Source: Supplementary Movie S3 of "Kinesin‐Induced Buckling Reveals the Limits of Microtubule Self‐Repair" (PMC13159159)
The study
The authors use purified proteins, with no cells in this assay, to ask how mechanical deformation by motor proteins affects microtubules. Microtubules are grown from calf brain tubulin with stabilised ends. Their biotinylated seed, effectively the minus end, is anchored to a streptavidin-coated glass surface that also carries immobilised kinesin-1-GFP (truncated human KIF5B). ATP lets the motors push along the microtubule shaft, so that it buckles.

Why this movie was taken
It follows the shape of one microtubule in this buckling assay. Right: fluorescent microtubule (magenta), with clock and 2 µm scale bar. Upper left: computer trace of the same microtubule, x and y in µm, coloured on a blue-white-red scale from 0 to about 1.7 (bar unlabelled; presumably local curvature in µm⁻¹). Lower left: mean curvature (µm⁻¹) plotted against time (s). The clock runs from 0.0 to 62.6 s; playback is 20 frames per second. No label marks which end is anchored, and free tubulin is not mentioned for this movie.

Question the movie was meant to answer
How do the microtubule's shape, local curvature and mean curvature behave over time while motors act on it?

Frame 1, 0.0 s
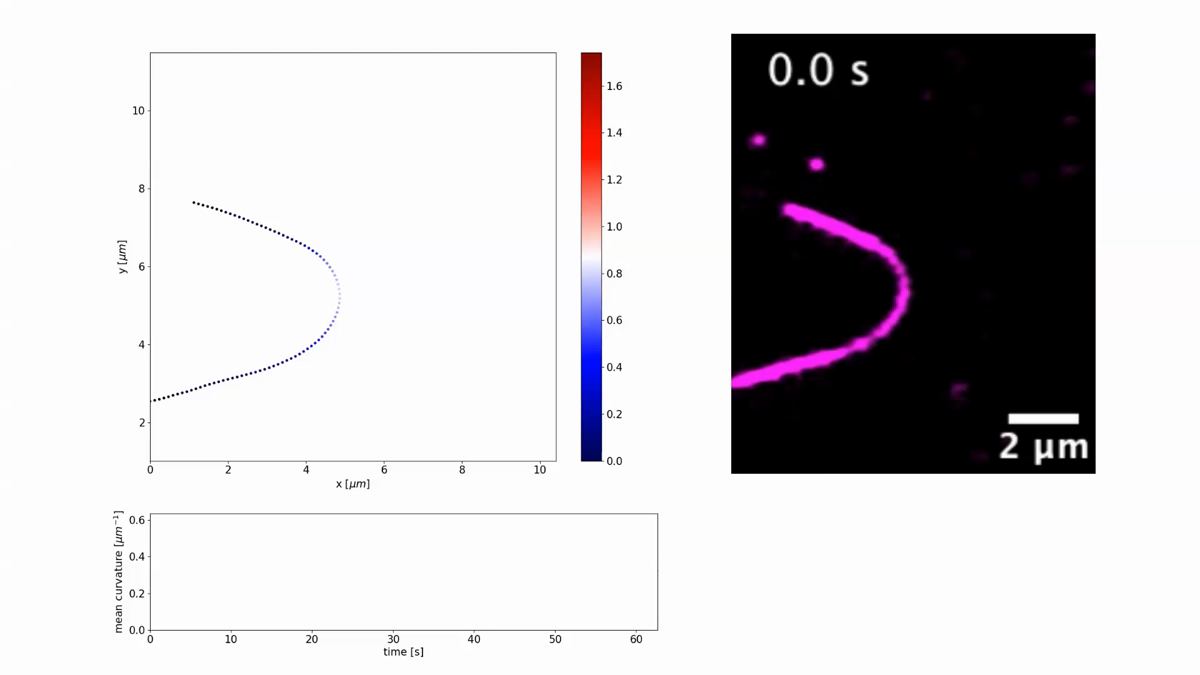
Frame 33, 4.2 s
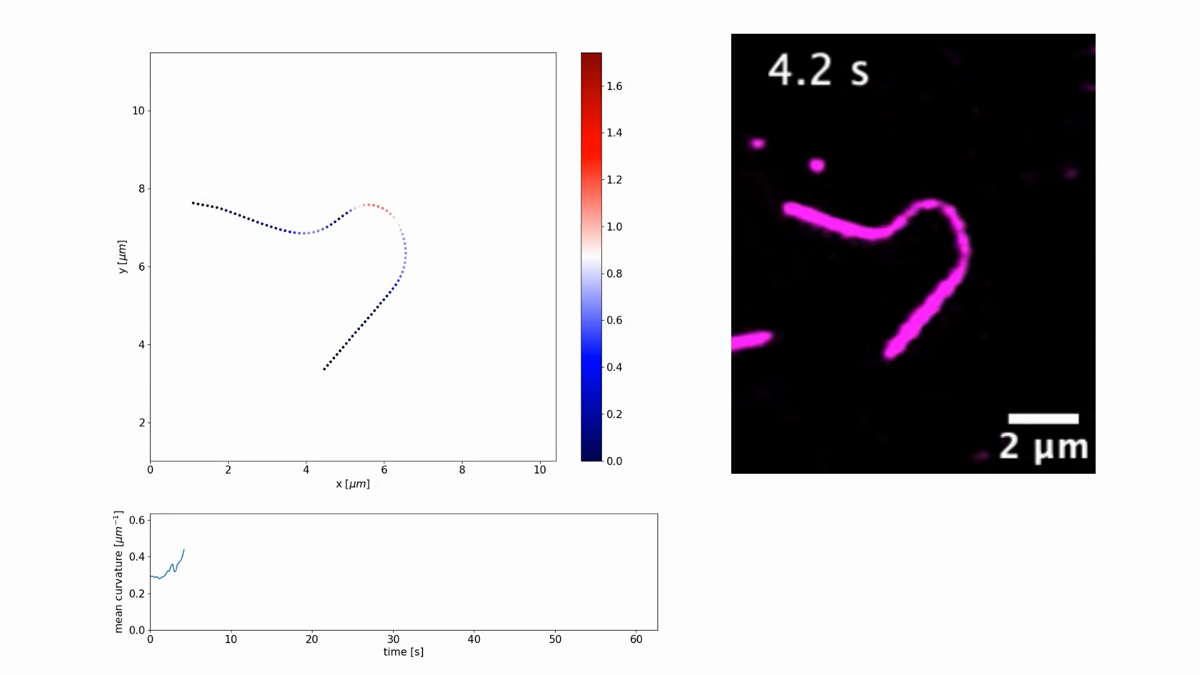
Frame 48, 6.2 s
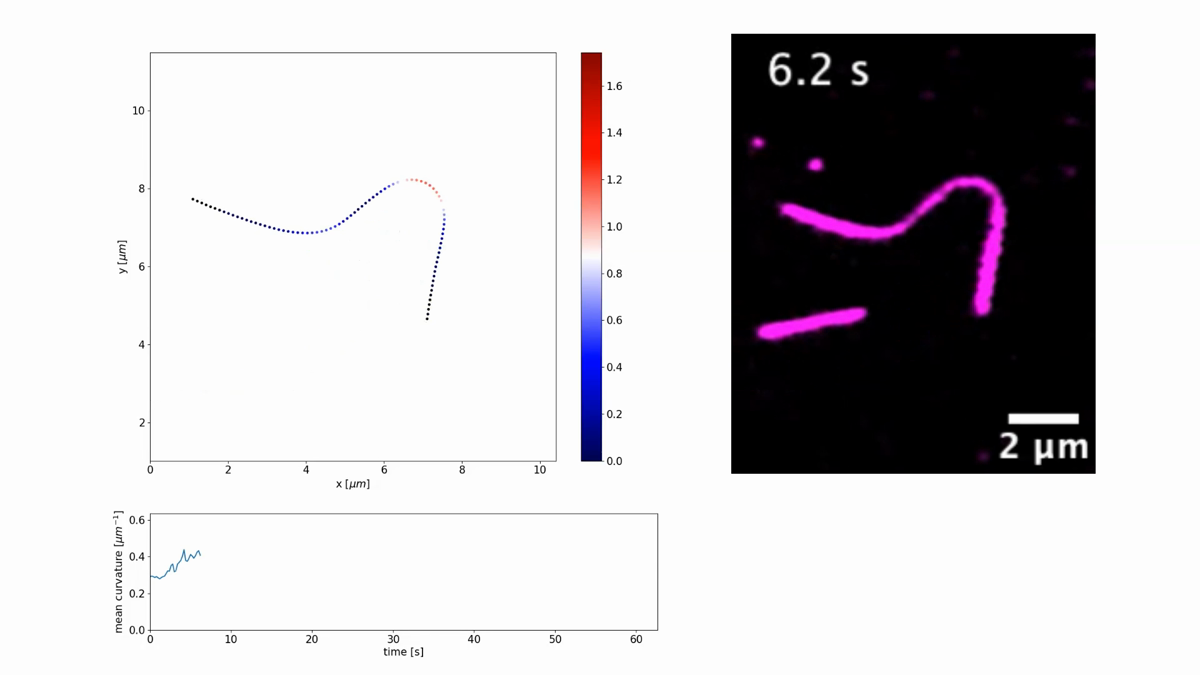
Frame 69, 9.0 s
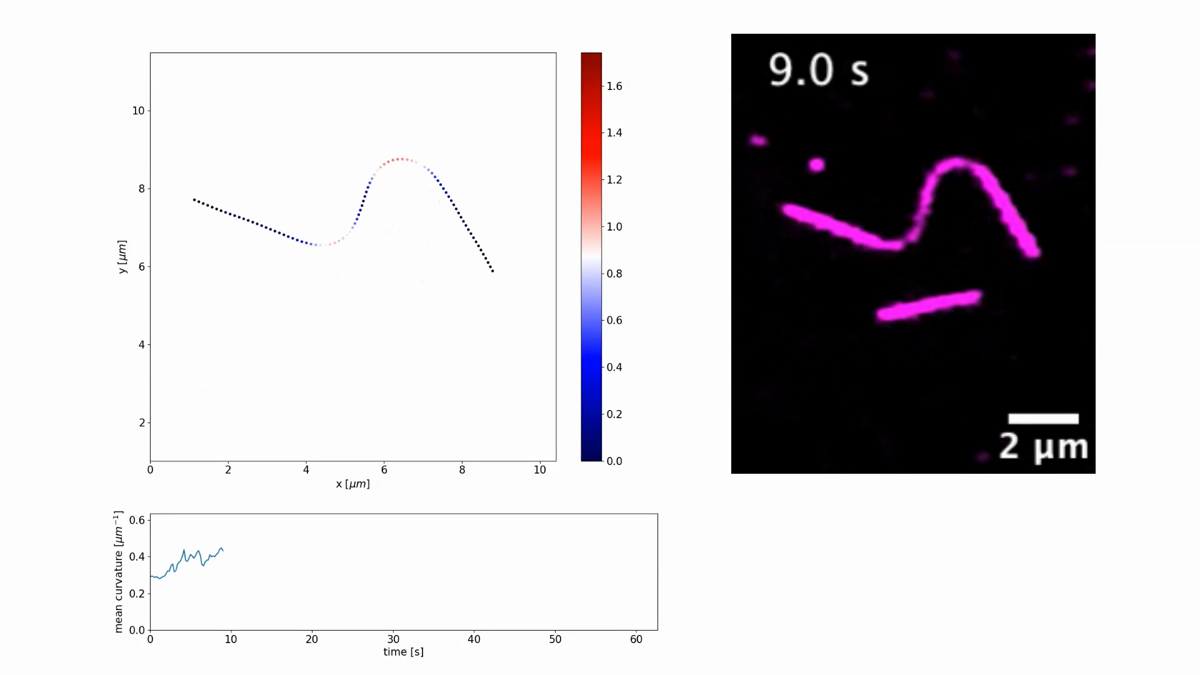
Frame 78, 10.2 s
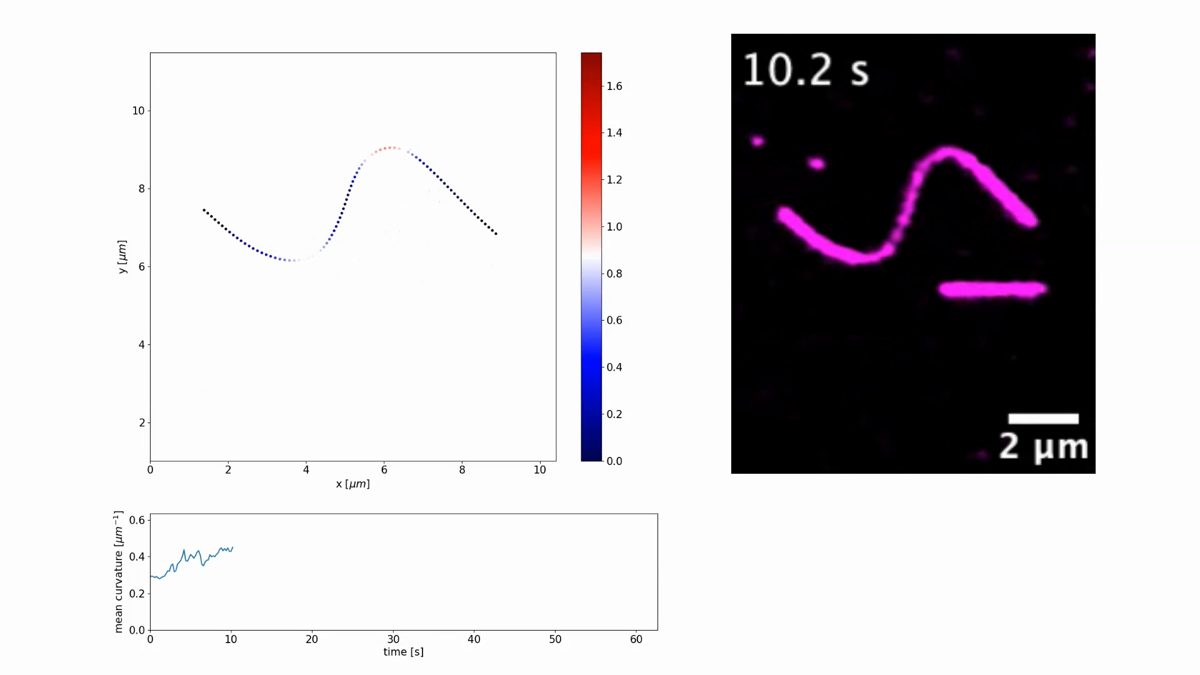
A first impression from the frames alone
The beat always alternates in sense, although its timing varies more than twofold. Seen: the dominant bend reverses sense every time. Going outward from the still tip it turns clockwise (0 s), anticlockwise (14), clockwise (19.6), anticlockwise (26.8), clockwise (34.4), anticlockwise (44.6), clockwise (48-50), anticlockwise (53.6) and clockwise (62.6). The free arm sweeps to and fro like a wiper, mostly over 200-270°, and never makes a full turn. Intervals between outer-bend losses run from about 4.5 to 10 s, and shapes recur closely (0-6 s and 34-39 s; 16 and 31.8 s; 24.6 and 51.8 s). Inference: the order is fixed while the timing is loose, as in a relaxation oscillator that resets when a bend is lost. Motors on a pinned filament could instead keep rotating one way or spiral, so strict alternation needs an explanation. One possibility is that each bend leaves the anchored stretch loaded in the opposite sense.

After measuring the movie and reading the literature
Pinned microtubule beats side to side, like flagella
One microtubule held at one end and pushed by kinesin bent left, then right, in 8 of 8 successions with uneven timing, which is the travelling-wave beat that the paper itself reports for this filament and reproduces in a simulation.

What could not be tested comes first. There is one filament, no second experimental filament was tracked, and no condition was varied. The cause of alternation is therefore inferred.

What is seen holds. I removed repeated frames, traced the filament in 309 of 314 images and mapped signed curvature. Nine bends follow one another and alternate in 8 of 8 successions. They are first seen 0.9-4.2 um from the held end, travel outward and vanish near 7-8 um, about where the bright cap begins. The free arm sweeps 210-269 degrees and never turns fully; intervals between bend losses are 4.4-9.4 s. Measured by phase the half-cycles spread less, 5.0-9.0 s. Leading shape modes trace one loop four times, though the angle plot the reader suggested did not give a clean loop.

The best explanation is ordinary. Kinesin pushes the shaft towards its held minus end, and papers I opened report that a clamped filament pushed along its length beats. The base direction here moves within about 110 degrees, which fits a clamp with some give. In the authors' simulation S9, with the minus end fixed, all 22 turning extrema alternate in sign. A fixed end is not enough by itself: simulation S11, at low motor density, bends to one side in the frames I viewed.

Two parts of the reader's reasoning need correcting. The beat is not reset by loss of a bend, since each new bend is present 3.8-10 s before the old one goes. And because bends coexist, neighbours must differ in sign or be counted as one, so strict alternation is partly geometry. What needs a cause is that this filament does not rotate or spiral.

The behaviour is not a rule for the assay. In the same paper a clip labelled spiralling turns mostly one way and others loop. S2 and the left half of S13 show the same filament, so they are not replicates; my S13 tracking failed its check.

The source paper describes this in words for this movie, shows it in Figure 2d and models it in Figure 5b. Not stated in the passages I read are the half-cycle scatter and a discrepancy: the S2 clock runs 1.44 times the S3 clock for the same shapes. Full cycles of about 14 s in S3 become about 20 s on the S2 clock, nearer the plotted 0.045 per second. Supplementary figure pages were not viewed. Overall: real, ordinary and already published.

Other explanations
1. Relaxation oscillator reset by loss of the outer bend (about 7%). For: sudden drops in mean curvature and uneven phase speed. Against: the next bend already exists in 8 of 8 cases.
2. Random sense, alternating by luck (under 2%). A coin toss gives about 1/256 for 8 successions, but that null is weak because of overlap; the S9 simulation also keeps alternating.
3. Dynamic clamping by motors near the pin rather than by the biotin seed (PMC12056559): not separable here, and a variant of the best explanation.
4. Built-in twist or curve (under 3%). Against: turning amplitude is almost equal in both senses.
5. Tracing, repeat-frame or splicing artefact: rejected by my own trace from de-duplicated fluorescence frames.

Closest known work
Nearest: PMC13159159 (source; opened in passages): same filament and oscillation, plus a model that reproduces it. What is left as new is only the count of senses and the half-cycle scatter.
PMC11483626 (KnotResolver, opened in passages): microtubules clamped at the plus end on surface dynein; tangent-angle kymographs of four filaments show periodic base-to-tip waves, called flagella-like. Same phenomenon with motor and clamped end swapped, at millihertz. It credits Yadav et al. 2024, not opened.
PMC12056559 (opened in passages): simulated pinned filaments fluctuate, rotate or beat 'alternating between clockwise and anticlockwise'; it cites earlier theory that clamping gives beating, and reports that reversal starts at the pinned end. Modelled on actin and myosin.
PMC8728166, PMC3678140, PMC11285820 (abstract openings only): related beating-filament theory with different geometry or drive.

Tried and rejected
Base-angle against free-angle plot: no clean loop; shape modes gave one. S13 left tracking: 130 of 230 frames passed and alignment to the known trace reached only r=0.46, so it failed its own check and is not used. S2 after about 90 s: tracking breaks on the timer text and the colliding filament, so it was read by eye. Spiralling clip: base angle turned about 530 deg one way and turning was mostly negative, but traced ends swapped early, so it is indicative only. Coin-toss null set aside because coexisting same-sense bends cannot be counted. Peak and zero-crossing lists alternate by construction, so I rely on the signs of the extrema and on the bend map.

